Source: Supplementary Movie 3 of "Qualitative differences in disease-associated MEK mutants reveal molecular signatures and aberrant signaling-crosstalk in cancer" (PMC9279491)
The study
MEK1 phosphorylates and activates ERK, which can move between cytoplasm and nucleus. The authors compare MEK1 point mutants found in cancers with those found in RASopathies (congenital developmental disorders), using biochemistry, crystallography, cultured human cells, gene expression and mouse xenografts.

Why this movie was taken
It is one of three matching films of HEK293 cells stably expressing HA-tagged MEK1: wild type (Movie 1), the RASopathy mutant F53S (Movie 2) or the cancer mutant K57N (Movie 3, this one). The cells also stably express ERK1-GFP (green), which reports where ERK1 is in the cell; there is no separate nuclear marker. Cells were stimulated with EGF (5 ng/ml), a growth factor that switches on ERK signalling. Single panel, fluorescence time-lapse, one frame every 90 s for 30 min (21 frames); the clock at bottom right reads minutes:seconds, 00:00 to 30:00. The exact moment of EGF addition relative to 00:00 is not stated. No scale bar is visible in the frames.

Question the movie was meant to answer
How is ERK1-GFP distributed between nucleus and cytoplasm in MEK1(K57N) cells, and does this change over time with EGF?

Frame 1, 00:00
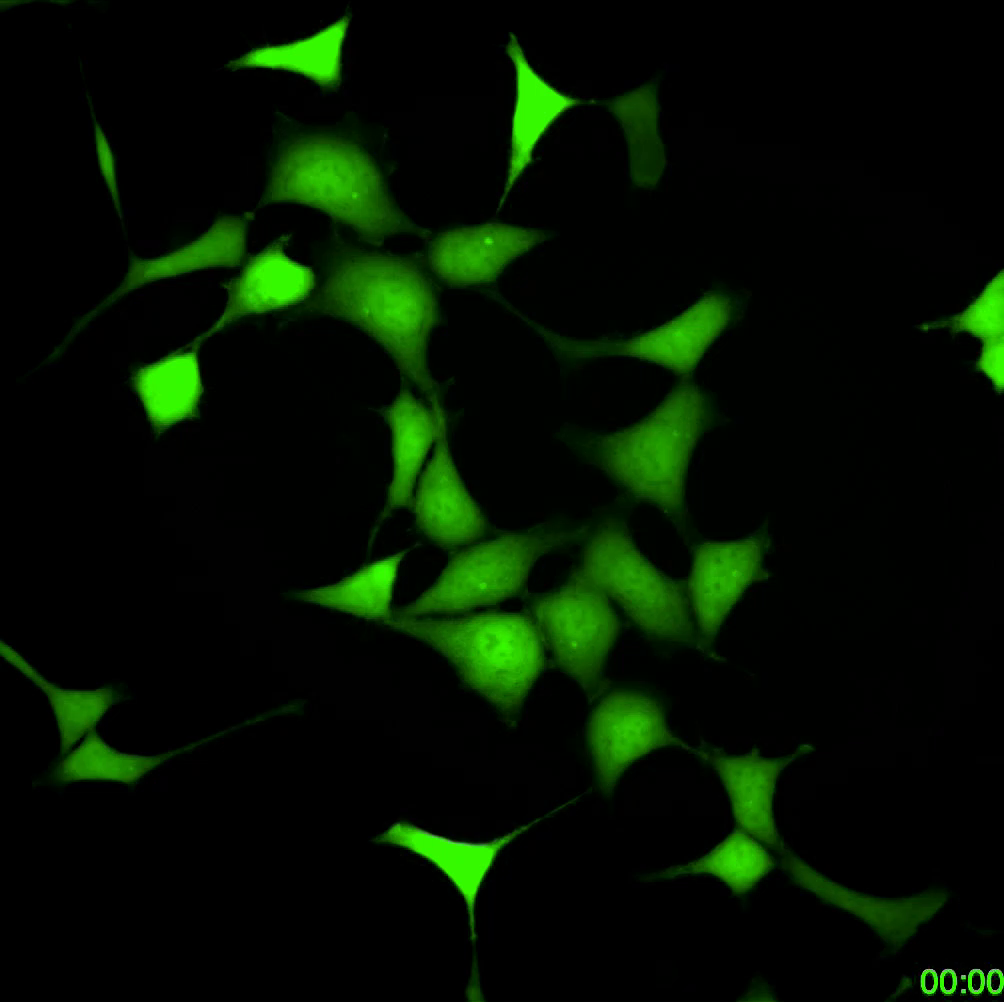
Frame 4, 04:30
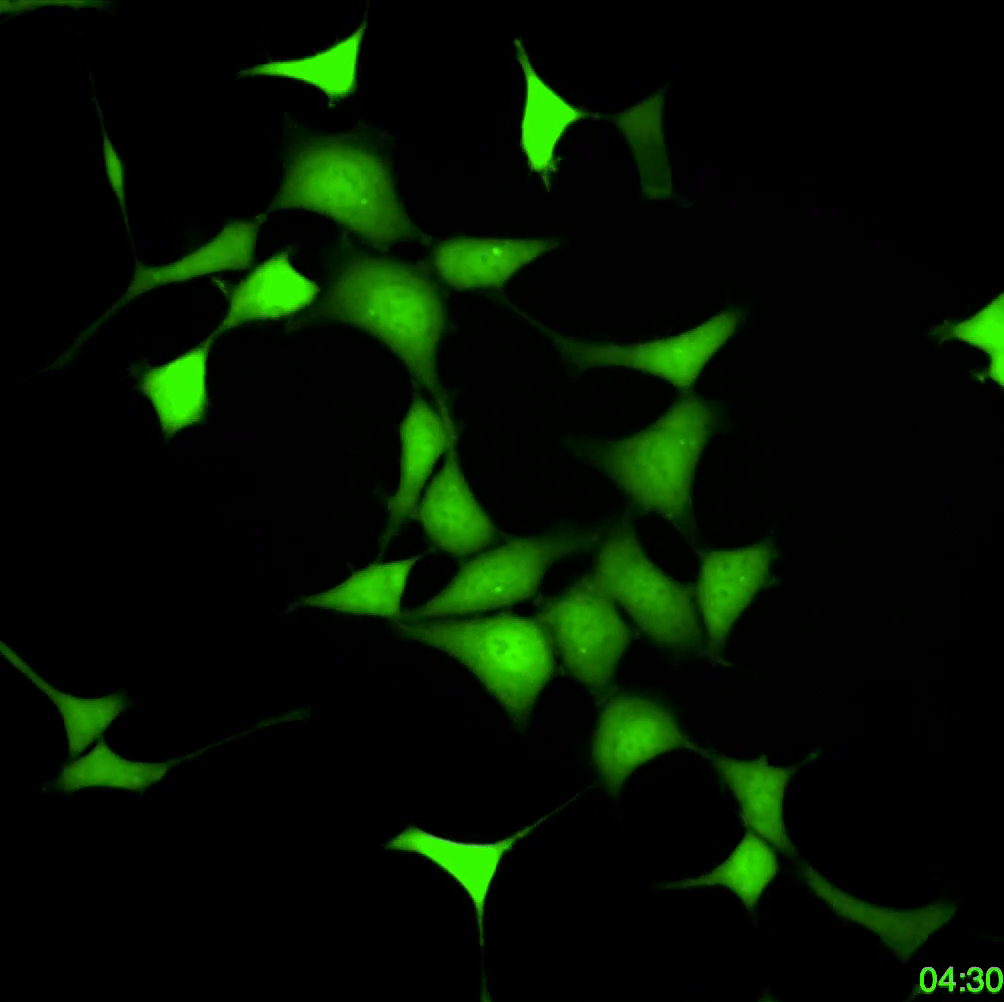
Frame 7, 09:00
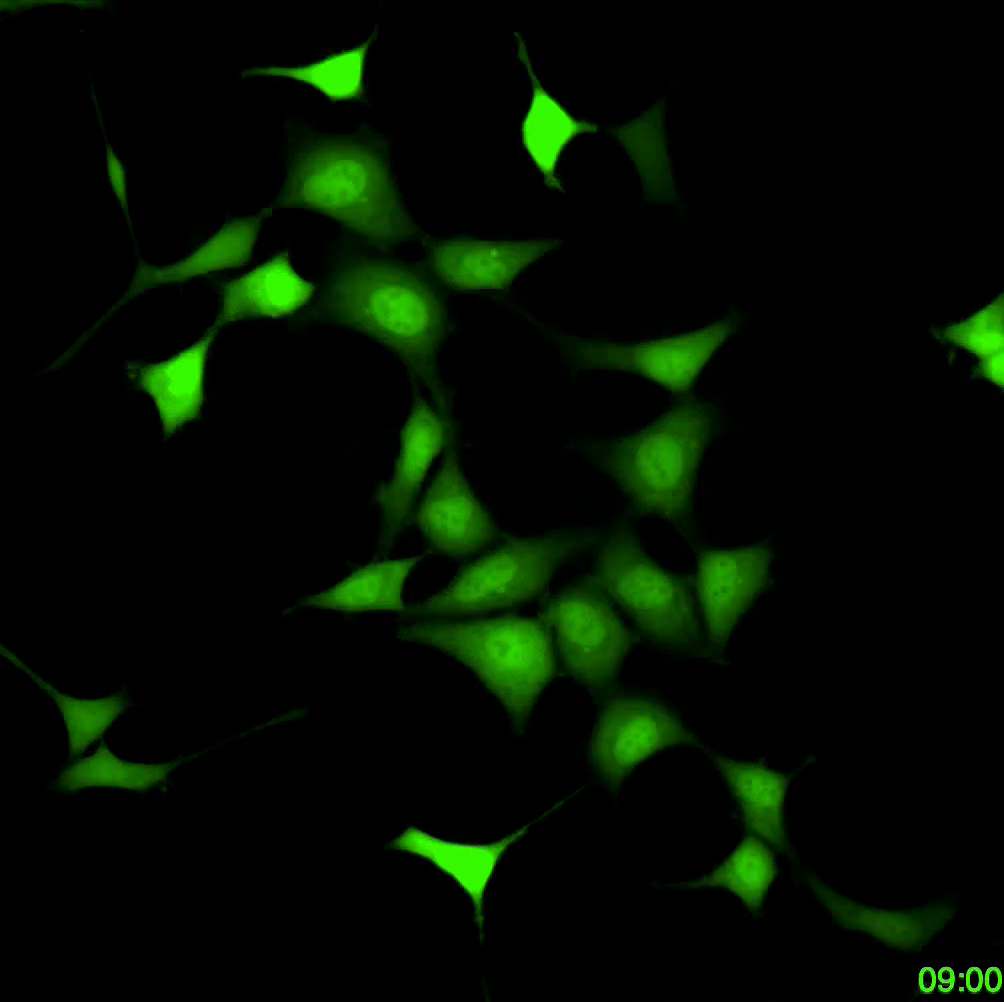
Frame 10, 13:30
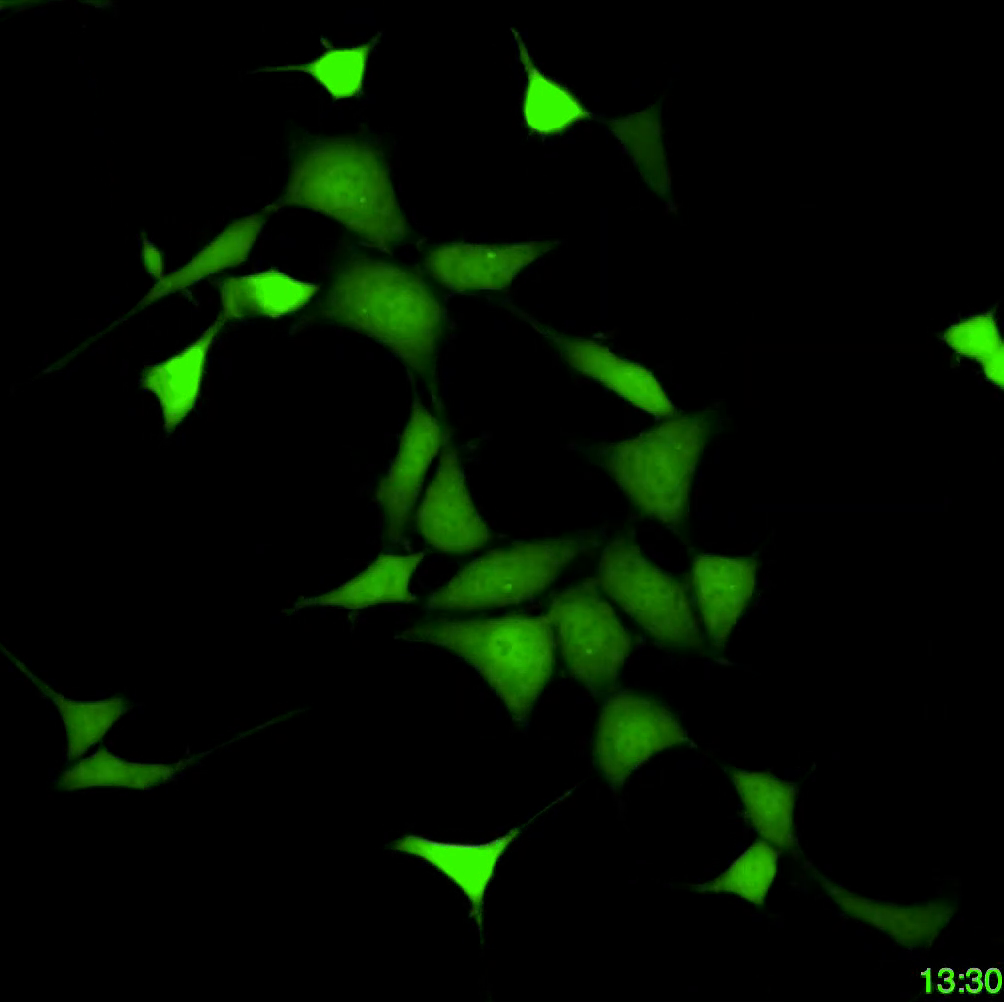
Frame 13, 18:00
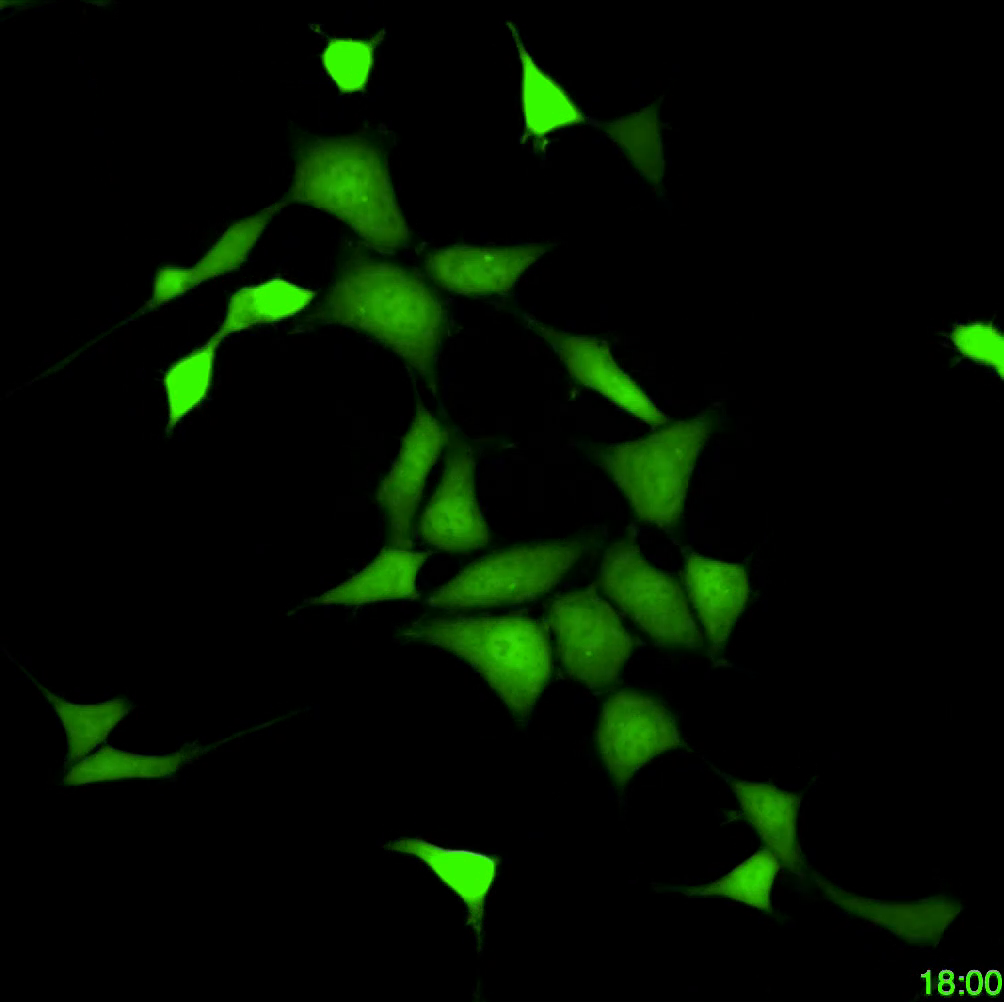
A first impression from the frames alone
ERK1 is not excluded from nuclei at any time, including the first frame. Frames: no readable nucleus is darker than its cytoplasm, and the ratio is near 1.3 at both 00:00 and 30:00. The notes report dark nuclei at the start of the wild-type and F53S films. Known: MEK binding helps retain resting ERK in the cytoplasm. Inference: basal activity of K57N may already release ERK1, or the mutant may anchor ERK1 less well whatever its activity. Excess reporter over MEK1 and a thicker cell centre are alternatives.

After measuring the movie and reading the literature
Cancer-mutant MEK1 cells keep ERK1 in the nucleus
In cells carrying the cancer mutant MEK1(K57N) the signalling protein ERK1 already fills the nucleus at the start of the film, as the authors report and plot, but at least five wild-type cells look the same, and the cause was not tested in the films.

In HEK293 cells with the cancer mutant MEK1(K57N), ERK1-GFP is not kept out of the nucleus. In 15 of 15 unsaturated cells measured, the brightness step at the nuclear edge was above 1 at 00:00 (median 1.32). EGF raised it in all 15, to 1.68 at 07:30, and it returned to 1.33. One track slid off its cell after frame 7; in the other 14 no cell-frame of 294 fell below 1. The same measure finds dark nuclei where they can be seen: 16 of 16 F53S cells and 12 WT cells, both medians about 0.64.

Two limits come first. The WT nuclei were chosen because they were visibly dark. Five further WT cells, chosen because they looked filled, have a step of 1.38 and do not differ from K57N (p=0.20). Pooled, K57N is still higher (p=0.003-0.005), but this is one field per line. Also, 1.3 contains cell thickness, so 'not excluded' is safe and 'enriched' is not.

The finding is not new. The authors state that a considerable cohort of ERK is constitutively nuclear in K57N cells without EGF, show it in Fig. 4c and plot it in Fig. 4d, about 46% against 18% at time zero over five experiments.

What causes it is untested in the films: there is no inhibitor, no kinase-dead mutant and no MEK1 signal in the imaged cells. Basal activity is the best reading, since K57N cells have about 20-fold basal P-ERK, and the mutant MEK1 itself remains cytoplasmic in a fixed-cell image. Several observations go against activity as the only cause. The K57N resting step is above the dark-WT peak of 0.97. In WT, P-ERK persists at 20 min while the reporter has largely moved back. And the five filled WT cells, of which four rise with EGF, look like K57N cells.

A shortage of MEK anchor relative to reporter would explain those WT cells. The nearest other paper I opened, PMC4627772, reports this for overexpressed ERK2, even under a MEK inhibitor, and corrects it with extra MEK1. Against that rival, the filled WT cells are dim, not bright, and MEK1 bands are roughly similar between lines.

What is left as new is only that a few WT cells share the pattern, a known kind of effect. Measuring HA-MEK1 and ERK1-GFP in the same cells before EGF, with and without acute MEK inhibition, would settle it. I rate the finding as confirmed but already published.

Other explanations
(1) Too little MEK anchor for the reporter, whatever the activity, about 30%. For: five WT cells filled at 00:00, 4 of 5 rise with EGF and all end at 1.18-1.51, with dark-nucleus cells beside them; PMC4627772 reports such nuclei with overexpressed ERK2, also under U0126, corrected by MEK1. Against: those WT cells are dim (cytoplasm 40-69), no brightness correlation in any line, HA-MEK1/MEK1 bands roughly similar in the blots, although it is not stated that these were the ERK1-GFP cells. One of the five does not rise. (2) K57N anchors ERK less well by itself, about 10%: no binding data seen. (3) Thickness or focus, about 5%: can inflate 1.3 but would have to hide dark nuclei in 15 of 15 cells, while nuclei are sharp at 07:30 in the same field. (4) EGF before 00:00: very unlikely; the rise comes at 06:00-07:30 in all three films.

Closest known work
PMC9279491 (opened, source): the same finding in the same film, quantified. PMC4627772 (opened, passages): overexpressed eGFP-ERK2 in NIH-3T3 is homogeneous or nuclear at rest through MEK/ERK imbalance; MEK1 co-expression restores exclusion; differs: ERK2, wild-type MEK, transient. In that paper the brightest cells are nuclear and weak cells homogeneous; the filled WT cells here are dim. PMC2585810 (opened, passages): ERK1-GFP shuttling, no MEK mutant. PMC6081382 (search opening only): active MEK mutants by biochemistry. Left as new: only the unremarked filled WT cells, and that kind of pattern is known.

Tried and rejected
Otsu outlines failed or spilled on several WT/F53S nuclei, replaced by hand ellipses. A first measuring run printed nothing. Withdrawn: the p values from selected dark WT nuclei, the double-counted WT cell, and a general statement that all filled WT cells respond to EGF (4 of 5 do). Brightness as predictor and gamma as cause: rejected. Five searches gave no closer paper.

